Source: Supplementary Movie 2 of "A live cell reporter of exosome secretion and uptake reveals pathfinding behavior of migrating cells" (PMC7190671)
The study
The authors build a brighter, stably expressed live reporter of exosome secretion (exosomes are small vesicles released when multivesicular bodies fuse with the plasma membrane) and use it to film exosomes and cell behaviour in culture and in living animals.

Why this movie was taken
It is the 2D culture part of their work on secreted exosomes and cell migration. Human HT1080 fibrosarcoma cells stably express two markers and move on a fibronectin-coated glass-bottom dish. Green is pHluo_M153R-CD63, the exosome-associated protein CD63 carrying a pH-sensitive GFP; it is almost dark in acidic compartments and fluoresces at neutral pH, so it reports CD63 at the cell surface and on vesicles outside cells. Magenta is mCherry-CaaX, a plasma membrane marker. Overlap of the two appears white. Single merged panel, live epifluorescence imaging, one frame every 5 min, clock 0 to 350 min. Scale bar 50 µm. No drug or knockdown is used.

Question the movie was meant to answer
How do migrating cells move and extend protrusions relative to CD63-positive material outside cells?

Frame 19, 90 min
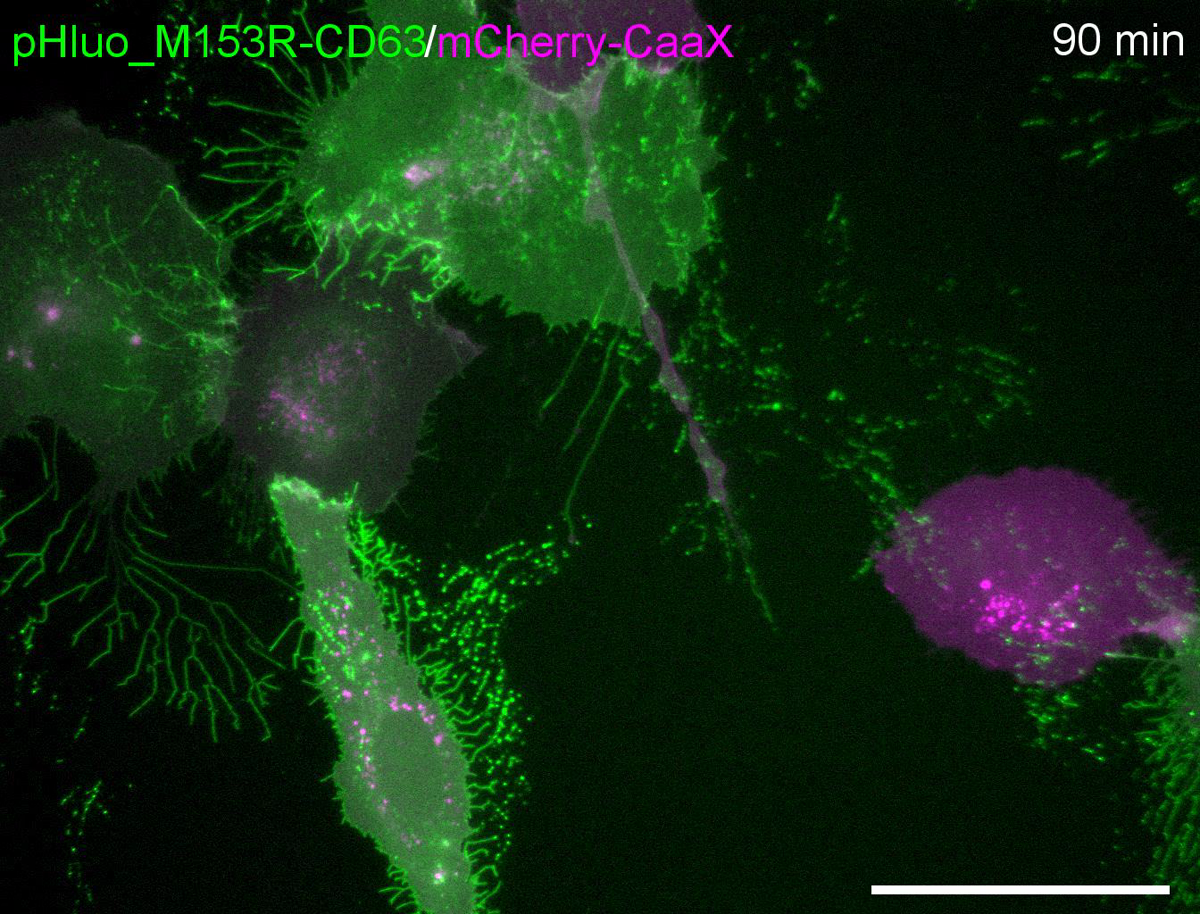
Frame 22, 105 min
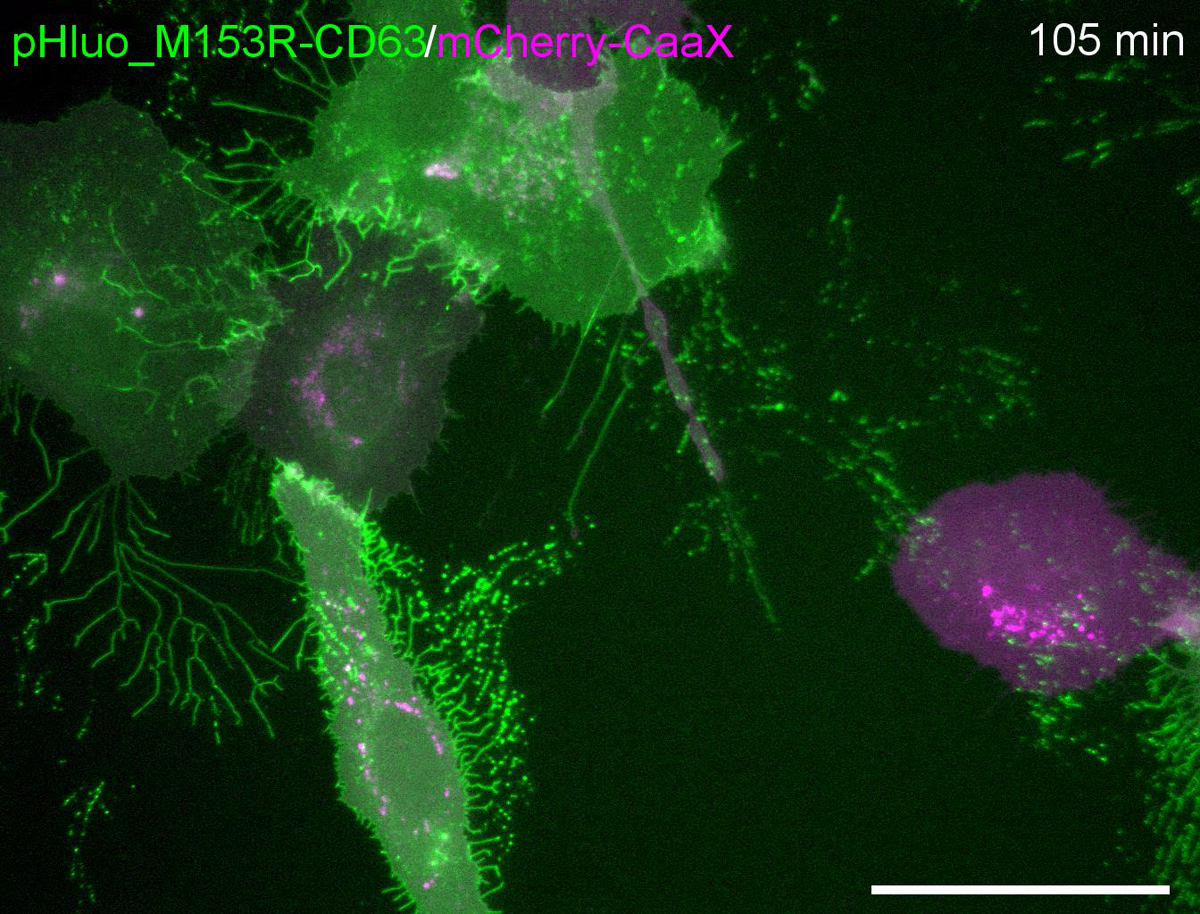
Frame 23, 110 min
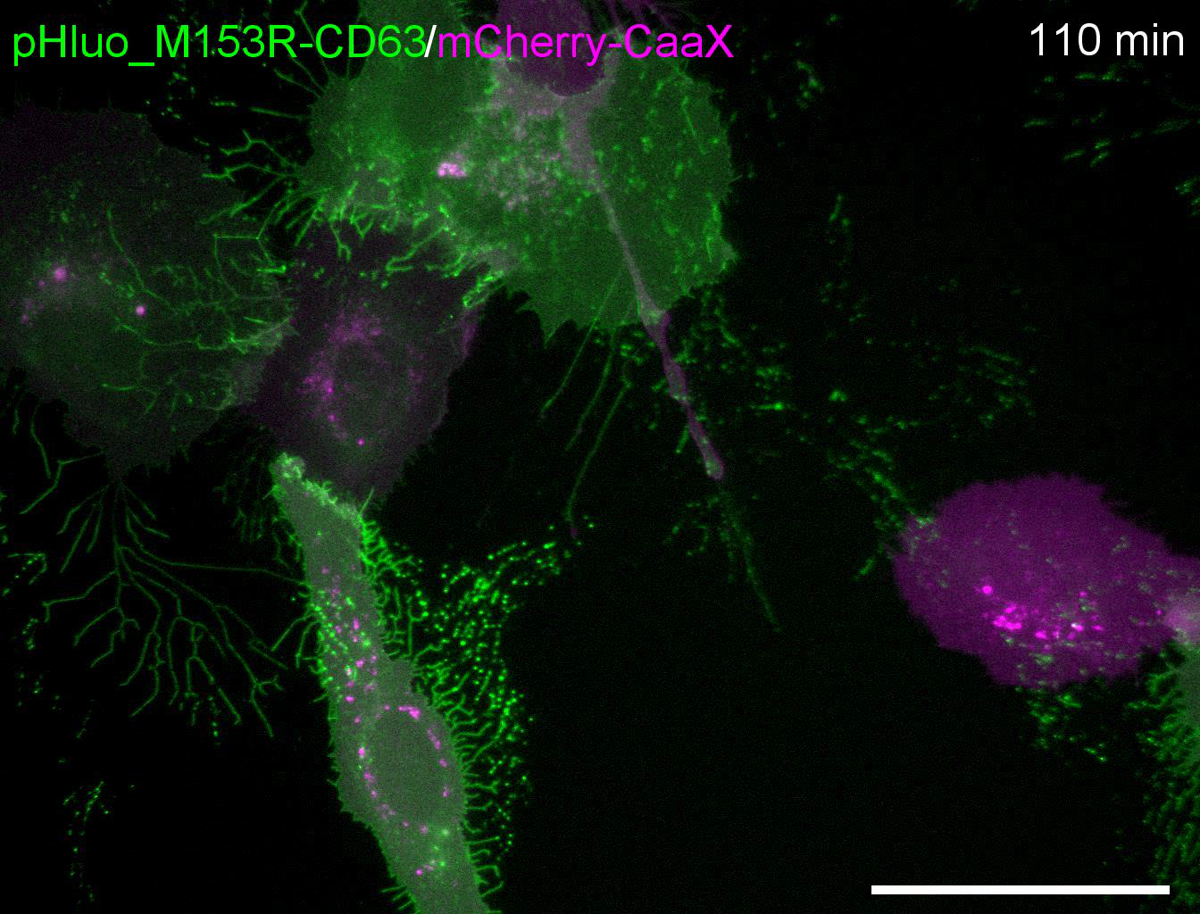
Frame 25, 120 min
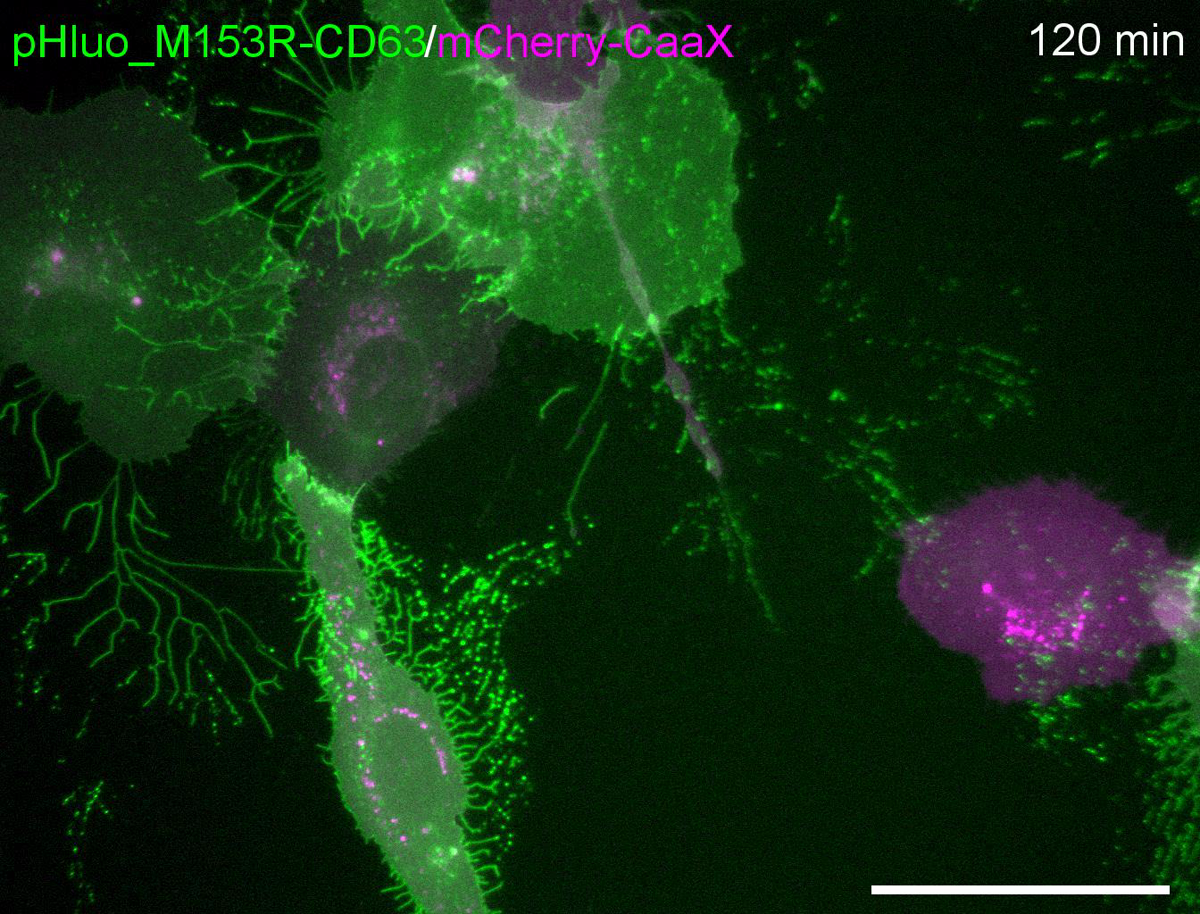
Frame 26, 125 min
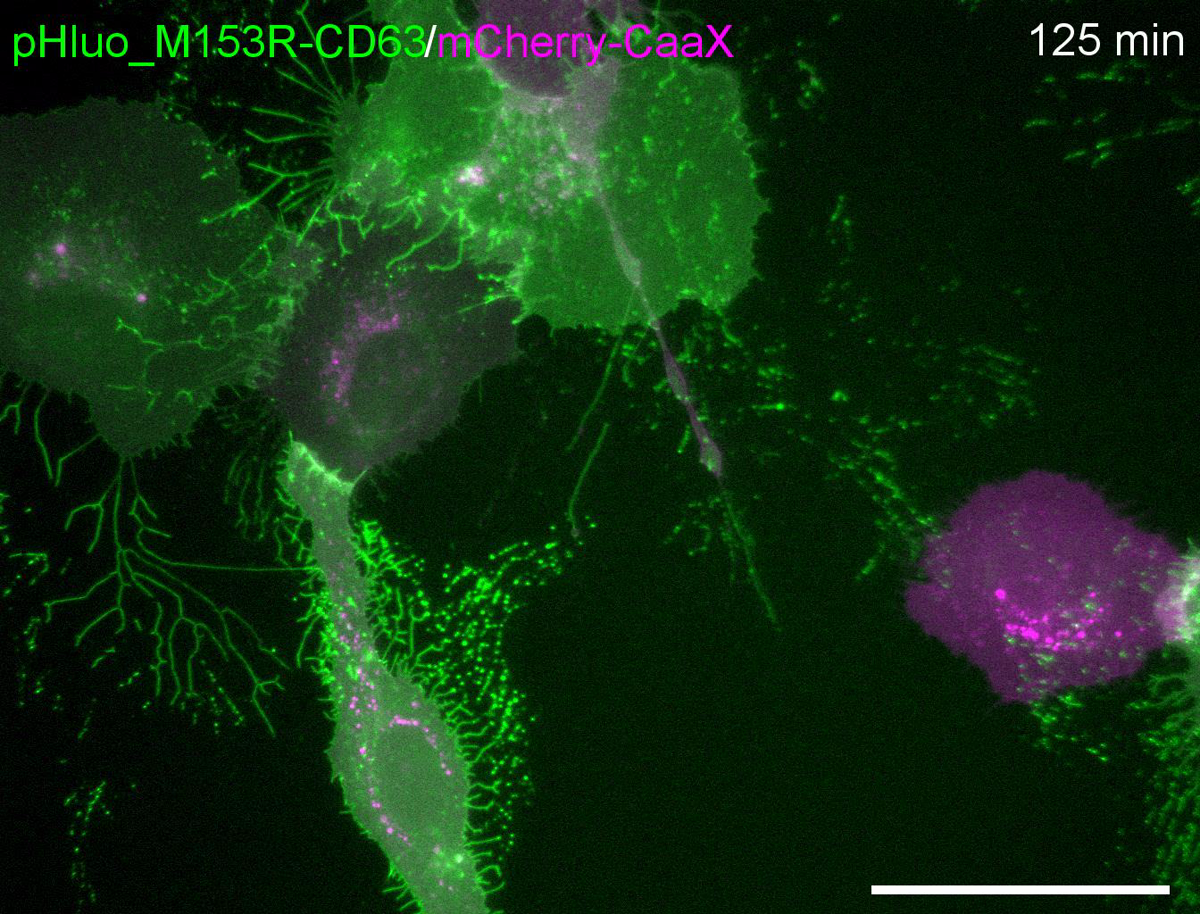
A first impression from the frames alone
A continuous branched retraction-fibre fan turns into rows of CD63 puncta that resemble an exosome trail. Seen: a fan drawn out at 60-80 min is continuous until about 120 min. Most of it breaks up between about 125 and 155 min, and puncta remain along many former branches. Inference: at least some punctate CD63 tracks are fragmented plasma membrane. Pearling, rupture or loss of tension could each explain it. This matters because a single late frame could not tell this track from secreted vesicles. The darkest frames fall in the same interval, but the beads persist after brightness returns.

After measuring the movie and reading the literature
Cell trailing fibres break into exosome-like dot trails
In one movie made to show trails of secreted exosomes, smooth fibres left by retreating cells turn, in four of the five fibre groups measured, into stationary rows of dots that look like an exosome trail.

What cannot be settled comes first. The identity of the dots needs electron microscopy of this footprint, fast imaging with a membrane dye, and fibre fate in Rab27a-depleted cells. None is available here. The change of shape, however, is seen directly.

When a cell pulls away it leaves thin membrane tethers, called retraction fibres. Here the far-left HT1080 cell withdraws at 60-90 min and leaves a branching fan of CD63-bright fibres, which later becomes rows of dots. Of 24 traced branches, 22 were smooth at 105 min and 20 were gapped at 205 min, at nearly the same display background; the median CV rose from 0.11 to 0.68. The dark frames are clipped from 130 to 180 min, so many onset times are approximate, but 10 of 24 branches were gapped by 125 min in bright frames. Attached fibres stay smooth at 205-220 min. Dots lie on the old branches in 84-91% of cases to 205 min and 75% at 300 min, against 21-22% by chance. They are stable (r = 0.98) and are not predicted by the earlier profile (r = -0.15).

Four of five fibre groups in this movie convert; the fifth is unclear. No other movie was measured. Two look suggestive, while fibres in Movies 6 and 7 mostly stay continuous for 60-108 min, so break-up is neither universal nor always quick.

The best explanation is in-place break-up into retractosome-like remnants. The nearest paper I opened, a review, describes vesicles from broken-off fibres, arranged like beads on a string and formed within minutes. The primary paper could not be opened. Cause is untested: line signal falls to 0.63, which leans towards rupture with loss, but 45% of beads exceed 1.2 times the fibre level, so pearling remains possible. Exosomes on the fibres may contribute.

The source paper reads trails as exosomes, partly because the dots lack CaaX. Its Fig. 4a is this movie and does not discuss the fan's fate. Its Fig. 3c shows beaded fibres and vesicle rows in fixed cells, without the transition. In this single fan, intact fibres already have low red/green (0.10-0.13, against 0.52 in the cell body), so CaaX absence may not exclude fibre origin. That point rests on one compressed merged movie without a crosstalk control, and two dark frames gave 0.29.

What is new is narrow: a known process, seen with an exosome reporter inside a movie shown as exosome trails. It does not overturn the paper, whose knockdown, marker and front-deposition evidence stands apart from this fan.

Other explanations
1. Exosomes already lined the fibres, and the dots are what stays when the fibre retracts or loses signal (about 0.12 alone, about 0.3 as a contributor). For: correlative SEM shows 80-160 nm vesicles in linear trails and along retraction fibres; Rab27a knockdown lowers deposits (text only); the fibres are CD63-rich relative to CaaX. Against: the pre-break profile is smooth (CV 0.10) and does not predict bead positions (r -0.15). A dense lining below resolution is not excluded.

2. Dark-frame, compression or display artefact (about 0.01). Frames 27-37 are clipped, but 10/24 branches were gapped by bright frame 26, frames 22 and 42 are display-matched, and attached fibres stay smooth at frames 42-45.

3. Focus change (about 0.01). Reference puncta keep their brightness.

4. Migrasomes (about 0.03). Beads appear along shafts in minutes rather than as micron-sized bodies at tips or junctions over hours (criteria).

5. Trimming or uptake by a neighbour (below 0.03). Most of the fan is not overrun during the transition.

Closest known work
Nearest opened: PMC11473597 (J Cell Biol 2024 review, passages). It describes retractosomes as 50-250 nm vesicles from broken-off retraction fibres, beads on a string, forming along fibres within minutes. Same: place, pattern, timescale. Left as new: it is seen with the exosome reporter pHluorin-CD63 in HT1080 cells, inside the movie used to show exosome trails. The phenomenon itself is not new.

PMC9525614 (Wang et al. 2022, the retractosome paper): could not be opened, so its cells and markers are unchecked; it may already include CD63.

PMC11081009 (opened, passages): argues that retraction-fibre/migrasome complexes be called released cell fragments. No CD63 fibre-to-dot movie in the passages read.

PMC7190671 (source, opened, passages): same cells and reporter, dots read as exosomes.

PMC9091308 (abstract only, a check, not opened): EV-rich trails of breast cells, including vesicles from plasma-membrane protrusions.

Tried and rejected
- Dark-frame clipping as cause: rejected by matched-display frames and simultaneous smooth fibres.
- Drift: at most about 3 px, corrected.
- Visible bright spots beforehand predicting the beads: no correlation.
- Material-conserving, regularly spaced pearling: not supported (median peak ratio 1.09, line signal 0.63, spacing CV 0.43, n=21), not excluded (45% of beads above 1.2).
- Tip-to-base wave of breakage: onset times do not order cleanly.
- Loss of membrane dye at break-up: the unmasked red contrast falls from about 12 to 5, but green falls in step and the local red/green ratio does not drop (0.109 to 0.128), so no selective loss is shown.
- Thin straight fibres as a fifth example: not clear (4/5 then 2/5 gapped).
- Movies 1 and 3 as repeats: by eye only, not counted.

